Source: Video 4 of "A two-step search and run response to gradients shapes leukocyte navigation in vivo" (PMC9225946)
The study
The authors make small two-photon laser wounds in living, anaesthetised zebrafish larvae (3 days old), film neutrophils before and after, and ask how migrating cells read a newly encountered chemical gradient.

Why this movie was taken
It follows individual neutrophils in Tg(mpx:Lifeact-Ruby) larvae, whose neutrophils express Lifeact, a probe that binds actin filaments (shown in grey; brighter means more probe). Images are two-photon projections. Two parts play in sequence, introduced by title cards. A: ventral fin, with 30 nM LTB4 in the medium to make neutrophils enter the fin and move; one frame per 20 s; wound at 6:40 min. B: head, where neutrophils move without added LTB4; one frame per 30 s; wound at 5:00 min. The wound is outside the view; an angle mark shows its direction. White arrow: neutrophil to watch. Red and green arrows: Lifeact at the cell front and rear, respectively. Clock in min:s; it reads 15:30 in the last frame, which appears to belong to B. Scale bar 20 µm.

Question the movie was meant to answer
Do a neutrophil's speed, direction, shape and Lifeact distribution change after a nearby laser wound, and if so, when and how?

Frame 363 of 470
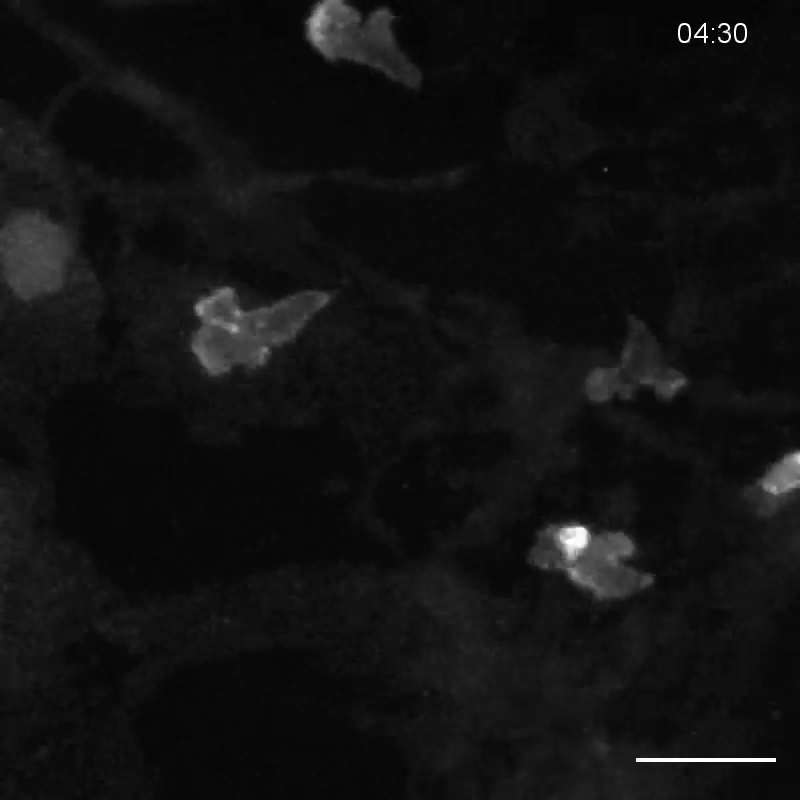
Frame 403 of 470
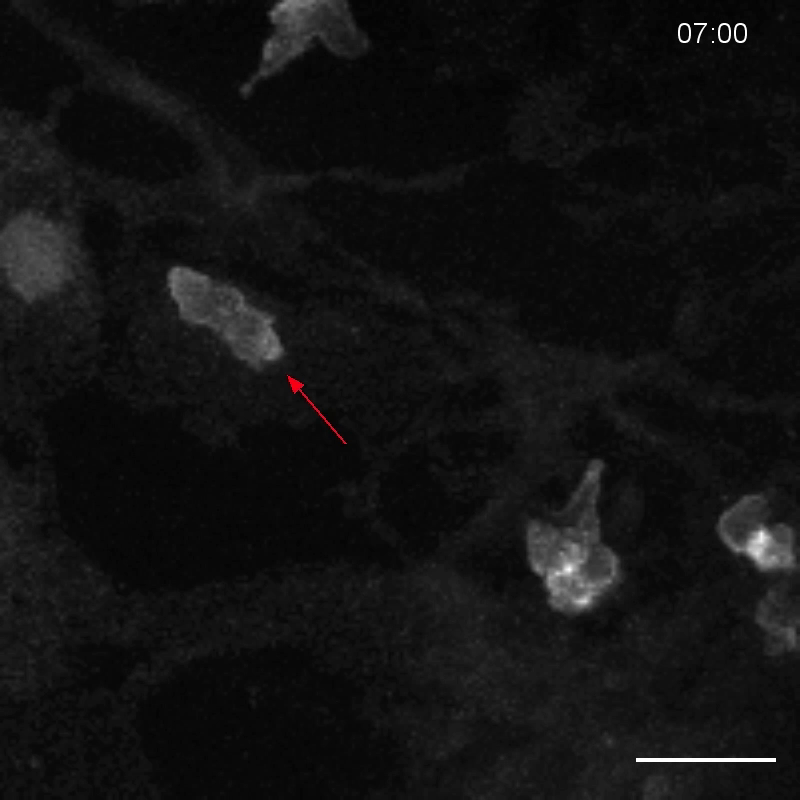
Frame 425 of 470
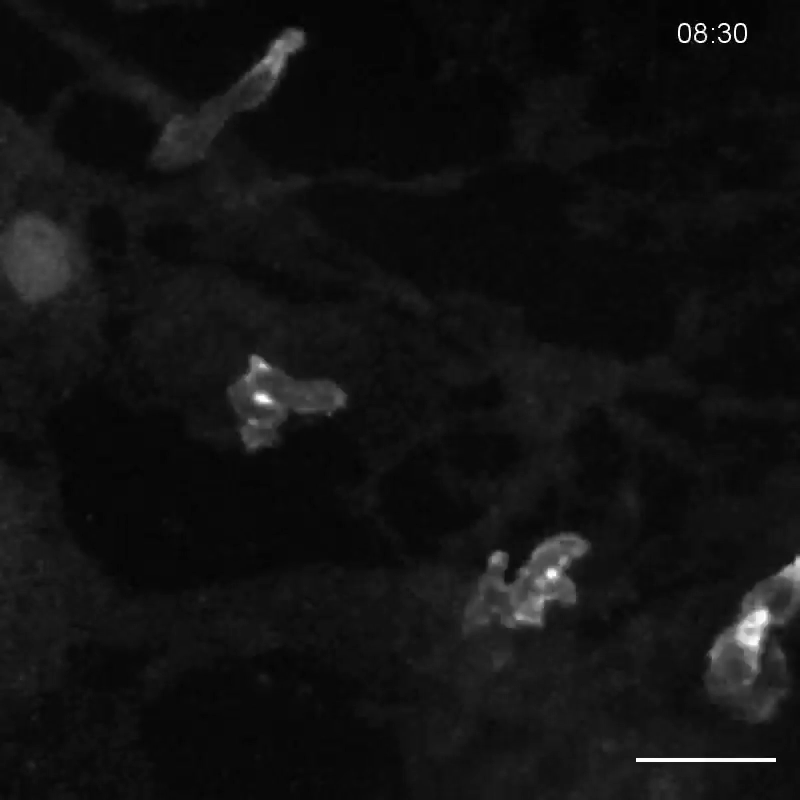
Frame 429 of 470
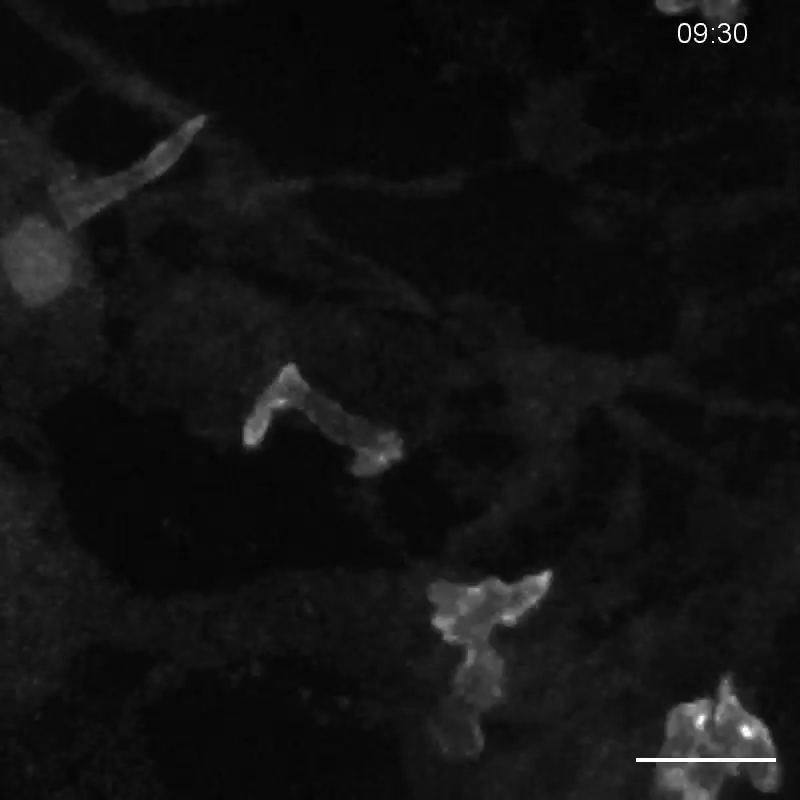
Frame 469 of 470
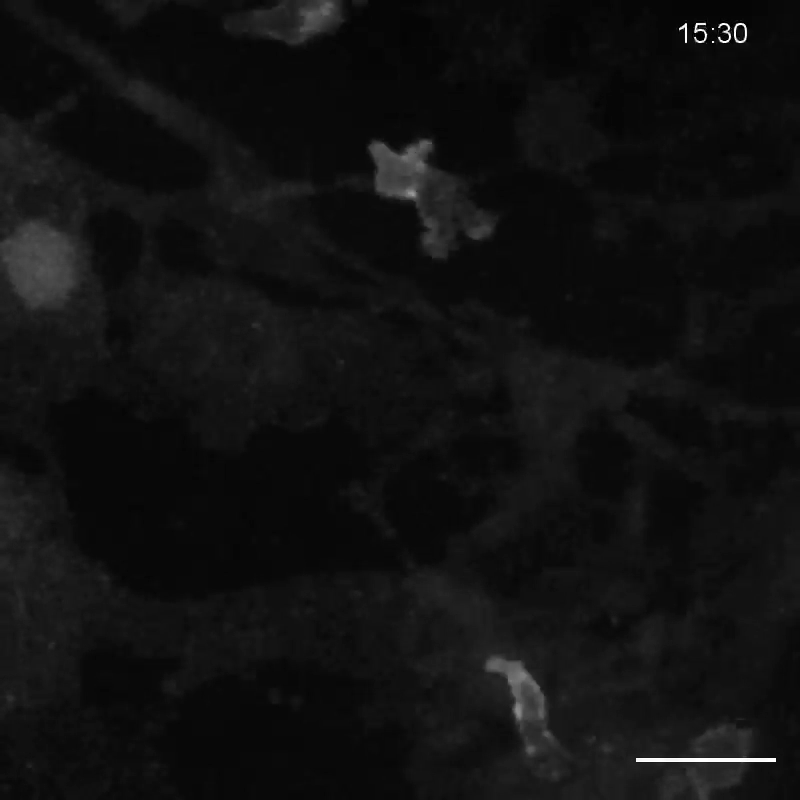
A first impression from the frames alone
The cell turns through two diverging arms that flank the wound direction, and the elbow between them becomes the new rear. Seen: the cell does not simply swap front and rear. It becomes a blunt column with nearly even Lifeact (7:00), compacts, then extends two arms at a wide angle (8:30–9:00), one on each side of the direction to the wound. One arm bends wound-ward and wins. The other, still roughly 11 µm long at 9:30, is gone by 10:00, and the Lifeact-dense tail then lies within a few micrometres of the former elbow. Retraction of about 11 µm in 30 s is faster than the cell's usual crawling. Inference: the cell may find the gradient by comparing two separated protrusions. The rear may be specified where contractile cortex gathers at the fork rather than inherited from the old tail.

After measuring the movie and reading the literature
Forked neutrophil draws losing arm into its tail
While turning toward a wound, one fish neutrophil twice stretches out two arms about 110 degrees apart and pulls one back; the rear lies at the corner because the cell's tail was probably there already, and forks that resolve in a similar way are seen in three other cells, one of them before any wound.

Three things cannot be tested here: what happens inside the decisive 30-second gap, whether myosin pulls the arm in, and whether the cell compares the gradient between its arms. The wound is off-screen and only actin probe is visible.

A neutrophil in a zebrafish head turns toward a laser wound. The first reader saw two arms, one lost, and proposed that the elbow between them becomes the new rear. The shapes are real. At 9:00 arms of 17.6 and 15.1 um stand 108 degrees apart; at 10:00 one is gone and the tail lies 3.5 um from the former elbow. Area, total probe and tissue position are steady enough to exclude focus loss or drift.

The claim that the elbow newly acquires rear identity is not supported. At 8:30, while the arms still grow, a bright spike left by the collapsed former front lies 2.7 um from the later elbow. The same cell forks again: at 10:30 the old tail spike sits at the corner, and by 11:30 the lost arm's bright end projects beyond the corner as the tail. In five eye-picked forks in four cells, a tail or spike was present at the base before the losing arm had gone, in five of five; four were measured and one, in Video 8, judged by eye. One of the five preceded any wound: there the losing tip closed on the old tail from 19.7 to 8.1 um and merged. This is not a census, so no rate follows.

Some measurements limit my reading. The losing tip clearly ends as the terminal tail in only one of five forks. In the followed fin cell the losing arm did not brighten and the old tail stayed the end. In the first head fork the new tail is indeed nearer the elbow than the losing tip.

Flanking the wound direction has a 30% chance for arms this wide, and the losing arm was probably the nearer to the wound in both head forks. Tissue brightness differs under the arms in the first fork only. Retraction beats centroid speed but not this cell's own tail, which moves 10.3 um in 30 s.

The paper shows this cell in Fig. S2E, skipping the first fork, and draws a Y-shaped multipolar front with its tail at the junction in Fig. 4E, but I found no arm resolved into the tail. The nearest known result is in neutrophil-like cells at forked channels. What is left is a similar sequence in living tissue, and one possible reversal of an untreated head cell, against 0 of 17 fin cells.

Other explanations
1. Rear specified de novo at the fork (first reader), about 10%: for, 10:00 tail 3.5 um from elbow and one 30-s gap; against, a spike precedes the elbow and a tail precedes loss of the arm in 5 of 5 forks. 2. Losing tip alone becomes the tail: for, fork 2; against, the followed fin cell, where the old tail remains the end. 3. Gradient compared between arms: for, arms flank the wound direction in both head forks; against, 30% by chance, the losing tip was probably the nearer to the wound (79% and 96% of draws by angle, 88% and 96% by distance), and 1 of 5 forks precedes the wound. Not excluded. 4. Tissue geometry: for, fork 1 loser over darker tissue (10.1 vs 15.3); against, fork 2 no difference (11.8 vs 12.1). Possible contributor. 5. Artefact: against, constant area and Lifeact sum, small drift; under 3%.

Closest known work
Nearest opened: PMC10150694 (by keyword): HL60 neutrophil-like cells split into two fronts at an obstacle; myosin sits at the original rear, gathers in the losing front after the decision, and the losing front retracts to the apex. Same: two arms, old rear between them, one retracts. Differs: microchannel and cell line with actin, myosin and Cdc42 reporters. Left as new: only that a similar sequence is visible in living fish tissue without a built obstacle, 5 eye-picked forks in 4 cells, Lifeact only. PMC8595366 (by keyword): stepwise polarity reversal under optogenetics. PMC9225946 (source): multipolar fronts, search then run. Abstracts only, not opened: PMC12088397 (pseudopods compete, model), PMC7265309 (dendritic cells retract protrusions), PMC12757058 (branched macrophages and endothelial cells).

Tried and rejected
Fixed threshold of 50 cut off dim arms (102 to 44 um2), replaced by background subtraction. Wound-mark detection failed; wedge lines read directly. Losing arm always brightens: rejected by the followed fin cell. Tissue brightness picks the winner: not in fork 2. Not testable: wound distance, myosin, 3-5 s dynamics. Landmarks and forks chosen by eye; wound draws assume y = 800-1300 px.

